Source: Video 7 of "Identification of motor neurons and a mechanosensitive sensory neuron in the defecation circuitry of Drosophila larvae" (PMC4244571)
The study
The authors film gut and anus movements in third-instar larvae, look for the neurons connected with them, and use calcium imaging, light activation, silencing and laser ablation to test what these neurons do. One cell of interest is the anus sensory neuron (ASN), which lies near the anal slit and sends its axon to the terminal segment of the ventral nerve cord (VNC).

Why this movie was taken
It looks at the central end of the sensory pathway. PPK-Gal4 drives the calcium indicator GCaMP5 (brighter when calcium rises) in the ASN and in other body-wall sensory neurons; their axons in the VNC are filmed. Single panel in false colour, apparently blue for low and green to red for high signal; no colour bar is shown. The general method is confocal imaging of a larva held under a cover glass. Frame interval, scale, orientation, and whether the anus was probed or moved spontaneously are not stated for this movie.

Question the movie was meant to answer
Does calcium in these sensory axon projections change over time, and if so, when and where in the VNC?

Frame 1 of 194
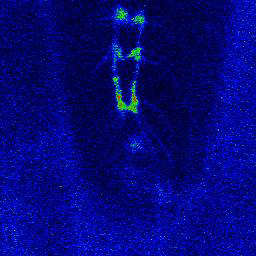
The axon terminals of body-wall sensory neurons form a ladder inside the larval VNC, and GCaMP5 in them reports calcium where they pass signals to central neurons. PPK-Gal4 is best known for labelling class IV dendritic arborization neurons, nociceptors whose dendrites tile the body wall. Their axons enter each segment through nerves, run along the midline neuropil as paired longitudinal tracts and, in many segments, cross it. The ASN joins this system from the anal slit and ends in the terminal segment. When a sensory neuron fires, spikes reaching its terminals open voltage-gated calcium channels; the calcium triggers transmitter release and brightens GCaMP5. The experiment asks whether such a rise occurs, and whether it is confined to the ASN's segment.

In this frame, paired tufts mark successive segments, joined by thin tracts, and the tracts converge into a U-shaped arbor with the strongest signal. Faint nerve-like processes reach the ladder from the sides. Beyond the U, toward what is probably the posterior tip, a dim midline patch may be the ASN's terminal field. I take this as a baseline: one frame cannot separate calcium from reporter amount, axon density or focus, so the bright U need not be active, nor the dim patch silent.

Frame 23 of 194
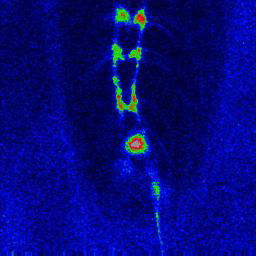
The sensory axons fire in separate groups, and the last and strongest response is in the terminal segment. Calcium first rises in the U-shaped arbor and an axon entering it from behind, from frame 10 to a plateau at frames 12–19. By frames 16–18 it peaks in tufts of the segments ahead on one side, along with an incoming lateral axon, and around frame 21 in the foremost tuft of the other side, which suggests body-wall neurons responding to movement or touch. The small midline field gains only slightly around frames 15–18 and settles again. Then, with the U already falling, it jumps in a single frame, from 22 to 23, to the top of the scale.

A thin axon leading posteriorly lights up with it, and a faint haze appears on the opposite side. This fits spikes arriving from the periphery and opening calcium channels in the terminals; in class IV neurons, calcium rises partly through voltage-gated channels (PMC8390926). It supports my guess that the patch is the ASN's ending, though the axon is not traced to the anus. Focus drift is unlikely to explain it, because the ladder stays sharp. Whether the anus opened or was probed is not visible.

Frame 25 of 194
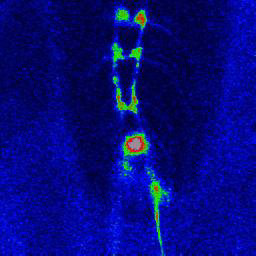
The terminal-segment input is still building while the segments ahead quiet down, so the drive is now concentrated at the posterior end of the sensory map. The midline field, already at the top of the scale, enlarges its brightest core, while calcium falls modestly in the anterior tufts, which argues against a general gain change.

The posterior axon brightens along its visible length, and a swelling with a short side branch emerges. It lags the terminals, although spikes travel inward; probably terminals are rich in calcium channels and load quickly, whereas the shaft needs continued firing to accumulate a comparable signal. This lag is therefore not a wave moving outward. The axon drifting into focus could add to its gain.

By frame 25 the faint haze on the opposite side has sharpened into a short, bright process with a faint streak behind it, so a second, weaker or deeper axon is probably delivering spikes to the same field.

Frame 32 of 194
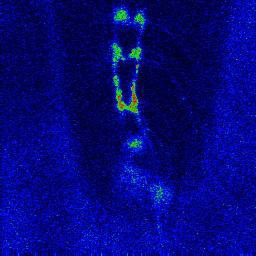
The terminal-segment input has switched off. Calcium in the midline field peaks around frame 26, still holds a broad saturated core at frame 28, then falls steadily to a small, dim patch by frame 32, so the response is a discrete burst. The likeliest reading is that spikes stop arriving, the terminal calcium channels close, and pumps and exchangers clear the calcium, with GCaMP5's own unbinding adding to the decay.

The posterior axon falls alongside the field, both reaching a little under half of their peak by frame 30. The swelling and the opposite-side process fade more slowly, still near a third of their peak at frame 32 when the terminals are close to rest. Terminals thus rise first but do not outlast their axons, perhaps because they clear calcium faster; the swelling also blurs, so out-of-focus signal may stretch its tail. The shared fall supports a second input joining this burst.

The U-shaped arbor meanwhile brightens again, and the process leading posteriorly from one arm with it, peaking around frames 28–29. Bleaching or a general gain drop therefore cannot explain the fall; the U's inputs are probably driven separately.

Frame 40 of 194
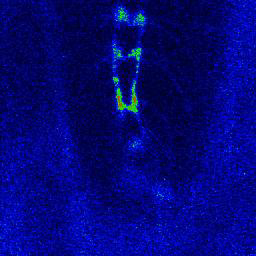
The terminal-segment input returns to rest and stays there. Calcium in the midline field falls quickly until about frame 35, then levels off as a dim patch much like the one in frame 1, with no second burst. A fast fall into a plateau is what clearance looks like once spiking has stopped: pumps and exchangers restore resting calcium, GCaMP5 releases its bound calcium, and what remains is probably resting reporter fluorescence.

The posterior swelling and the opposite-side process fade to similarly faint levels, but several frames later, nearing rest only at about frames 38–40. They keep trailing the terminals, through slower clearance in the fibres or blurred light from tissue out of focus.

The U-shaped arbor and anterior tufts also dim, but only modestly, so their inputs are probably quieting too, though bleaching or slight defocus could contribute. A thin process running posterolaterally from the U stays faintly visible, consistent with a peripheral route separate from the posterior axon's.

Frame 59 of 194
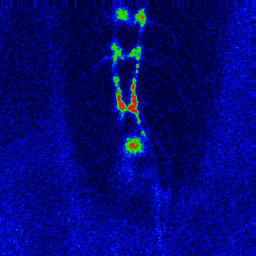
The terminal-segment input fires again, this time together with the segments ahead. Calcium in the midline field stays near its resting level through frame 58 and then steps up within one frame, without the saturated core of the first burst. The steep rise from quiet fits a new volley of spikes opening terminal calcium channels, and shows that the pathway had recovered.

The U-shaped arbor, the foremost tuft on the posterior axon's side and the process leading posteriorly from the U begin rising one or two frames earlier. A shared stimulus, perhaps a body contraction or touch, probably drove several sensory groups. The U alone also brightens briefly around frames 43–48 with no response in the field, so its activity does not by itself engage the terminal segment. The tissue moves around frames 52–59, so refocusing may add to the smaller rises.

The opposite-side process brightens with the field, while the posterior axon shows only a faint streak, which lines up with the U's own posterior process. This volley therefore probably arrives mainly by the opposite side.

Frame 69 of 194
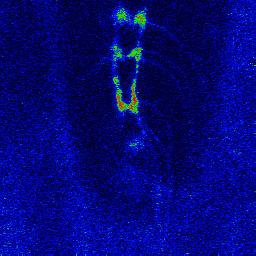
The second volley into the terminal segment ends, and this burst is weaker than the first. Calcium in the midline field stays high until about frame 62 but barely reaches saturation, falls steeply by frame 64, and is down to a small dim remnant by frames 67–69. The opposite-side process stays bright over the same frames, peaks around frame 62 and fades with the field, whereas the posterior axon, which lit along its length in the first burst, stays faint. A smaller response is what one would expect if only one of two converging axons fired strongly. A focus change could also hide the posterior axon, but the fainter fibre running along its route remains visible.

The segments ahead quiet more gradually. One anterior tuft peaks around frames 60–62 and then declines, while the U-shaped arbor peaks near frame 63 and loses roughly half of its rise by frame 69. The process leading posteriorly from the U dims alongside the midline field, so these inputs may share a stimulus, but the U's slower fall points to continued firing there. The rise and fall again argue for a transient response rather than sustained drive.

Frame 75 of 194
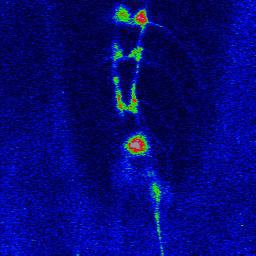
The terminal-segment input fires a third time, and strongly, while its neighbour ahead stays out of the burst. Calcium in the midline field sits at or slightly below its recent low through frame 73, jumps in a single frame, and by frame 75 has a broad, saturated core. That abrupt onset from rest fits a new volley of sensory spikes opening terminal calcium channels.

The posterior axon is only faint at frame 74, then lights along its length and swelling at frame 75, so terminals again lead the shaft. The opposite-side process rises over the same frames, more hazily. The return of the posterior axon, nearly absent from the second burst, together with a larger terminal response suggests that two axons feed this field and that here both fire, though refocusing may contribute.

The U-shaped arbor dims slightly, so the second burst's coupling is not obligatory. The foremost tuft on the posterior axon's side had already begun rising around frames 71–72, with its lateral axon visible, and its partner gains too, suggesting that body-wall neurons there were probably activated separately, before the terminal input.

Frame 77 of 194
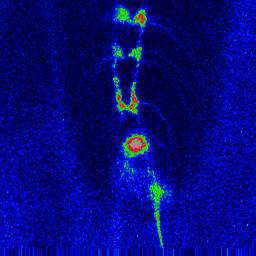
The terminal-segment input is still firing hard, and calcium is now building in its incoming fibres as well as its terminals. The midline field's saturated core keeps enlarging through frame 77, so calcium entry still outpaces clearance. The posterior axon also thickens and brightens, and its swelling widens as the side branch emerges, much as in the first burst. That recurrence supports a shaft that, once its neuron fires, loads more slowly than the terminals, though tissue movement or defocus may broaden it.

On the opposite side, the earlier haze resolves by frame 77 into a patchy process reaching toward the field, whose edge also spreads that way. The second input is therefore probably active again alongside the posterior axon, though a shared, partly out-of-focus bundle remains possible.

The foremost tuft and its lateral axon dim modestly, so that body-wall input is easing while the terminal one grows. The U-shaped arbor brightens slightly and a lateral axon entering it appears at frame 77; the tissue shifts in that frame, so this may be refocusing rather than new firing.

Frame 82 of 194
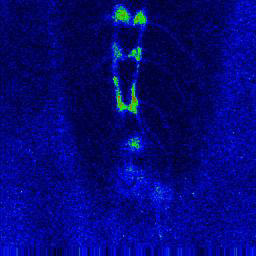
The third volley into the terminal segment has stopped, and calcium is being cleared from its terminals. The midline field keeps its saturated core through frame 78, loses most of it by frame 79, and shrinks to a small, dim remnant by frame 82. This fall takes about as many frames as the one after the first burst, which suggests that pumps, exchangers and GCaMP5 unbinding set the pace once spiking ends.

The posterior axon falls with the field, frame for frame, rather than ahead of it; both are below a third to two fifths of their peak at frame 81. The swelling and especially the opposite-side process fade more slowly and blur into a haze that still stands out at frame 82. As after the first burst, the incoming fibres trail the terminals, or their blurred light does. The two sides fading together fit a shared burst.

In the foremost segment, one tuft keeps dimming while its partner brightens around frames 79–81, so left and right body-wall inputs are probably driven separately. The U-shaped arbor dims only modestly, showing that the sharp switch-off is local.

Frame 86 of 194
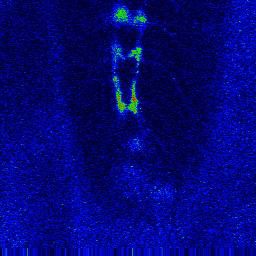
The terminal-segment input completes its recovery from the third volley and is again at rest. Calcium in the midline field loses its last bright core between frames 82 and 84, then holds as a dim patch through frame 86. This repeats the fast fall and plateau that followed the first burst, so the terminals probably reset fully each time and the remaining glow is mostly resting GCaMP5. No new spike-driven rise interrupts the decline.

The posterior swelling and the hazy process opposite lose much of their remaining excess over these frames but are still visible as blurred traces after the field has gone dim. That residue may be slower clearance in the fibres or out-of-focus light rather than continued activity.

In the foremost segment both tufts now dim. The one that had been falling since frame 75 drops close to rest, while its partner, which brightened late, declines less and stays above rest. This staggered timing supports separate left and right drive. The U-shaped arbor holds steady at its resting level, so the local recovery is not a loss of focus across the ladder.

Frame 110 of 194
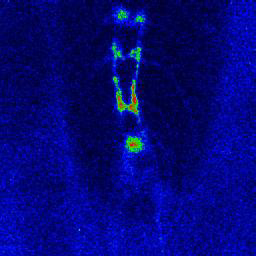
The terminal-segment input fires a fourth time after a long rest. Calcium in the midline field stays at its dim plateau through frame 108, then rises in one frame to near its peak at frames 109–110, with only a small bright core, so terminals that had reset respond again to a new volley. The bursts began at frames 23, 59, 74 and 109. Such uneven spacing fits occasional stimuli, such as movement or probing, better than a regular internal rhythm, though four events are few.

The U-shaped arbor brightens in both arms from about frame 108, and one tuft in the segment ahead gains too, while the foremost tufts barely change. This resembles the second burst, so a stimulus probably reached the neighbouring posterior segments as well, although a small focus change could add to the gain in the ladder.

The opposite-side process brightens just behind the field, while the posterior axon shows at most a faint streak. As in the second burst, the moderate response therefore probably arrives mainly along the opposite side, and the field's active part again lies slightly toward that side.

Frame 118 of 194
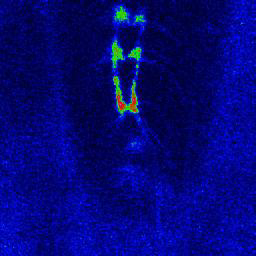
The fourth volley into the terminal segment ends without growing, while sensory inputs to the segments ahead become more active. Calcium in the midline field is already slipping from its peak by frame 111, declines slowly through frame 114, then drops to a dim patch by frames 117–118. The opposite-side process stays bright to about frame 114 and falls with it, while the posterior axon never lights along its length. As in the second burst, the input probably came mainly from one side; when it stopped, pumps, exchangers and GCaMP5 unbinding cleared the terminals.

The tufts ahead of the U-shaped arbor move the other way. They brighten from about frame 115, one more than its partner, with faint lateral axons visible on both sides, and one foremost tuft gains too. Body-wall neurons there are probably firing to a later or separate stimulus, although sharper focus could add to their gain. The U stays bright, its weaker arm strengthening, so its shared rise at frame 110 did not mean a shared switch-off.

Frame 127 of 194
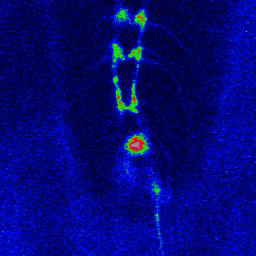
The terminal-segment input fires a fifth time, with a large response that reaches both its endings and its incoming axon. Calcium in the midline field stays at rest through frame 126, then in one frame saturates a broad core, as expected if a strong volley of spikes opens the terminal calcium channels. The posterior axon and its swelling begin to light in the same frame but are still thin and dim beside the saturated field, consistent with terminals loading first. The opposite-side process gains a hazy streak.

One foremost tuft starts rising around frame 124, its lateral axon becoming clearer, before the field responds. The third burst had a similar prelude, so a stimulus probably reaches body-wall neurons there first, perhaps through movement.

The U-shaped arbor stays bright to about frame 122, without any field response, and then dims. Across five bursts, the opposite-side process always rises with the field, whereas the posterior axon joins when the U is falling or flat (first, third, fifth) and stays faint when the U rises (second, fourth). Different stimuli recruiting one or both sides would explain this. Tissue tilt could hide the posterior axon, but its route holds a faint streak in the second burst too.

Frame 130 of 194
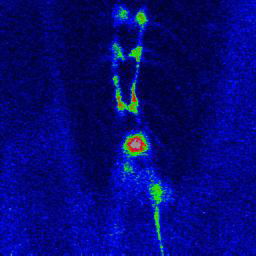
The fifth volley is still driving the terminal segment, and calcium keeps accumulating in the incoming axon while its terminals approach their peak. The midline field's saturated core grows by about half through frames 129–130, while the posterior axon brightens sharply by frame 128 and its swelling then fills out. This slower build-up repeats the first and third bursts and supports a shaft that loads later than its terminals, although clipping at the top of the scale could hide further gain in the terminals.

The opposite-side streak brightens from frame 129 into a distinct spot just behind the field, as in the first and third bursts, so the second input takes a strong part in large responses. A faint haze now also reaches from the swelling toward the field, hinting at a connection without tracing one.

The anterior tufts dim, especially on the side opposite the posterior axon, so body-wall input there is probably easing. The U-shaped arbor holds steady and sharp, making a large focus shift less likely, though slight tilt remains possible.

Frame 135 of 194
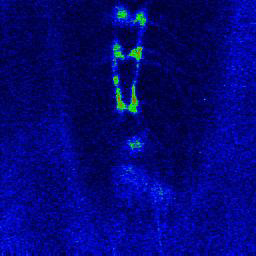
The fifth volley into the terminal segment ends, and calcium clears from its terminals and its incoming axon together. The midline field keeps its saturated core through frame 131, then falls each frame to a small, dim patch by 135. The posterior axon is still bright at 131 and drops in step with the field, both near half of their peak at frame 133 and well below it at 134. Spikes have probably stopped, leaving pumps and exchangers to clear the calcium. The swelling and the opposite-side spot fade over the same frames but trail, still at a third or more of their peak when the field is nearly at rest in frame 135, as after the first and third bursts. Saturation may hide the start of the terminals' fall.

The haze I described as reaching toward the field now looks more like a band between this spot and the swelling, perhaps out-of-focus fibres linking the two sides.

The U-shaped arbor and the anterior tufts change only slightly and stay sharp, so the switch-off is local.

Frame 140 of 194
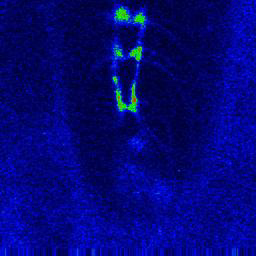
The terminal-segment input finishes recovering from the fifth volley and comes to rest. Calcium in the midline field loses its last bright points between frames 135 and 137, then stays at a faint glow through frame 140, so the dim patch at 135 still held some burst calcium. This is the same fast fall and plateau as before, consistent with clearance and GCaMP5 unbinding with no new spikes arriving. The hazy band behind the field fades more slowly, until about frame 139, and the posterior axon is no longer traceable; as the band is blurred, its lag may be out-of-focus signal rather than slower clearance.

Body-wall inputs farther forward behave differently. In the foremost segment, the tuft on the side opposite the posterior axon brightens and fills out in frame 140, while the tuft just behind it on that same side dims. These neighbouring inputs are probably driven separately, although slight tilt could contribute. The U-shaped arbor brightens briefly at frame 136, its posterolateral process becoming clearer, then eases back, without re-engaging the terminal field.

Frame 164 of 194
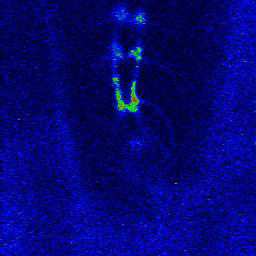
The terminal-segment input rests throughout this interval. Calcium in the midline field stays at its dim plateau through frame 164, with no sixth burst seen, and the hazy swelling behind it fades into the background by about frame 152. This quiet stretch is already as long as or slightly longer than any earlier gap between bursts, so it fits a pathway waiting for a stimulus, though fatigue cannot be excluded.

The body-wall response in the foremost segment ends meanwhile. The tuft that had filled out at frame 140 peaks at 141, loses most of that rise by 143 and sinks to a low level by about 150, probably because its axons stop firing and calcium is cleared. Its partner dims too and shows no new volley. The tufts one segment back weaken less, and the U-shaped arbor stays bright, so general bleaching is at most a slow background loss, though anterior tilt could contribute.

A thin process curving posterolaterally from the U becomes clearer at frame 164; with the U barely changed, focus is as likely as firing.

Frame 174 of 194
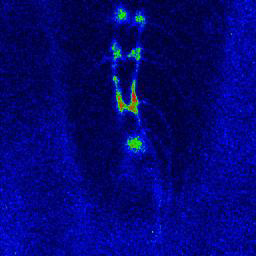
The terminal-segment input fires a sixth time, and body-wall inputs ahead are already rising when it does. Calcium in the midline field stays near rest through frame 173, with at most a small brighter core from 172, and steps up across the field at frame 174, as expected if a new volley opens its terminal calcium channels. The preceding rest is the longest yet; the recovery argues against lasting fatigue.

The foremost tuft opposite the posterior axon brightens gradually from about frame 170, whereas before the third and fifth bursts it was the tuft on the axon's own side that clearly led. This fits a movement or touch reaching body-wall neurons first, on either side. The U-shaped arbor strengthens from frame 173, mainly in the arm on the posterior axon's side, where an incoming axon becomes visible, and its posterior process now extends beside the field, though no junction is resolved. Sharper focus may add to these gains.

The posterior axon shows only a faint streak, as in the other bursts where the U rose, and this streak runs in line with the U's posterior process, so it may belong to the U's input.

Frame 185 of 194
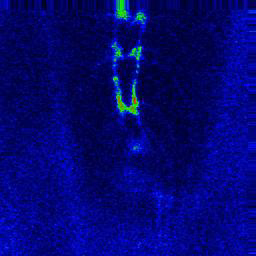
The sixth volley into the terminal segment peaks and ends, and body-wall inputs ahead outlast it. Calcium in the midline field peaks at frames 175–176 with only a tiny saturated core, falls through 179 and is near rest by 181, consistent with a brief volley followed by clearance. The process behind the field on the opposite side brightens with it, peaks around 177–178 and then fades, while the posterior axon stays a faint streak. As in the second and fourth bursts, this volley probably arrives mainly along the opposite side.

The foremost tuft opposite the posterior axon starts before the field but peaks around 178–179, with a tuft and lateral axon one segment back on the same side also bright. An early start therefore need not mean a briefer or completed response. The U-shaped arbor and its posterior process, brightest near 176–179, then dim, supporting a partly shared stimulus.

At frame 185 a tiny bright point returns in the field, too small to call a new burst; the tissue moves in that frame.

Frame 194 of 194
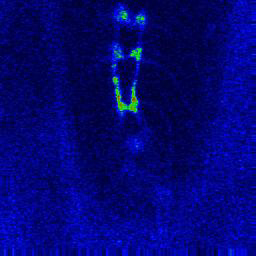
The movie ends with the terminal-segment input at rest after its sixth volley. The tiny bright point in the midline field is gone by frame 187, so it was probably a last trace of burst calcium or noise, and the field holds its dim plateau to the end. The posterior axon stays a faint blur, giving no sign of new firing.

Body-wall inputs ahead also settle. The foremost tuft opposite the posterior axon shrinks to a small core and the tuft just behind it on that side dims, while that tuft's partner and the U-shaped arbor stay bright. This probably reflects clearance as firing stops on one side, although slight tilt could contribute.

Over the whole movie, calcium in these projections does change: six discrete, irregular bursts in the terminal segment, each returning to baseline, sometimes shared with segments ahead. A process on the opposite side brightens in all six, the posterior axon strongly in three, so two inputs probably converge on this field. That fits transient sensory drive, but these frames prove neither that the field belongs to the ASN nor what triggered it.

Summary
Body-wall sensory axons carry spikes into the larval VNC. There, calcium entering their terminals should trigger transmitter release onto central neurons, and GCaMP5 reports that calcium. The small midline field behind the U-shaped arbor, probably the ASN's ending, rested at a dim level and fired six separate bursts, around frames 23–34, 59–66, 74–83, 109–117, 127–137 and 174–181. Each stepped up within one or two frames and fell back to a plateau, as expected when spikes stop, pumps clear the calcium and GCaMP5 releases it.

A hazy process on one side of the field rose in all six bursts. In the first, third and fifth, an axon leading posteriorly on the other side also lit along its length, and the field saturated. In the second, fourth and sixth that axon stayed faint, the field's response was smaller, and the U-shaped arbor rose with it. The U and the segmental tufts farther forward also fluctuated on their own. By frame 194 the field was again close to its frame 1 state, so the pathway responded repeatedly without visible lasting fatigue.

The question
Yes, calcium in these projections changes over time, and the movie answers this clearly. The largest changes are in the terminal midline field: dim in frames 1, 86 and 194, saturated in frames 23–28, 75–78 and 127–131, and high with little or no saturation in frames 59–62, 109–114 and 175–178. The U-shaped arbor and anterior tufts change too, but usually less and from a higher resting signal. "Where" is answered by relative position only, because segments are not identified and the axon is not traced to the anus. "When" is answered in frames, not seconds. Without a view of the anus, the movie cannot say what triggered the bursts. In the study's companion recording of the ASN near the anal slit (Video 6), its cell body also shows six irregular transients of a few frames each; this is compatible with the ASN driving the field but does not link the two.

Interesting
First, two inputs probably converge on the midline field, and bursts recruit either both or mainly the one opposite the posterior axon. The smaller bursts also lie slightly toward that side. They could reflect a bilateral and a one-sided stimulus. Confidence is moderate: tissue tilt could hide the posterior axon, but a faint fibre along its route remains visible in the second and sixth bursts. Single-cell labelling and one-sided ASN ablation, with a calcium-independent red marker, would test this.

Second, a foremost tuft began rising before the field in most bursts, and the U did so in some. Movement or touch may reach body-wall neurons first. Confidence is low, because the U and tufts also rose without a burst, as around frames 43–48 and 118–122. Timed probing at different body sites while filming the anus, or repeating the recording in an isolated CNS, would show whether peripheral input is needed.

Third, in the three large bursts the terminals rose ahead of the posterior axon, yet did not outlast it, and the swelling and opposite process faded last. Terminals may both load and clear calcium faster than the fibres. Confidence is low to moderate, since saturation and out-of-focus light distort the time courses. Faster imaging at lower gain through the whole depth would test this.

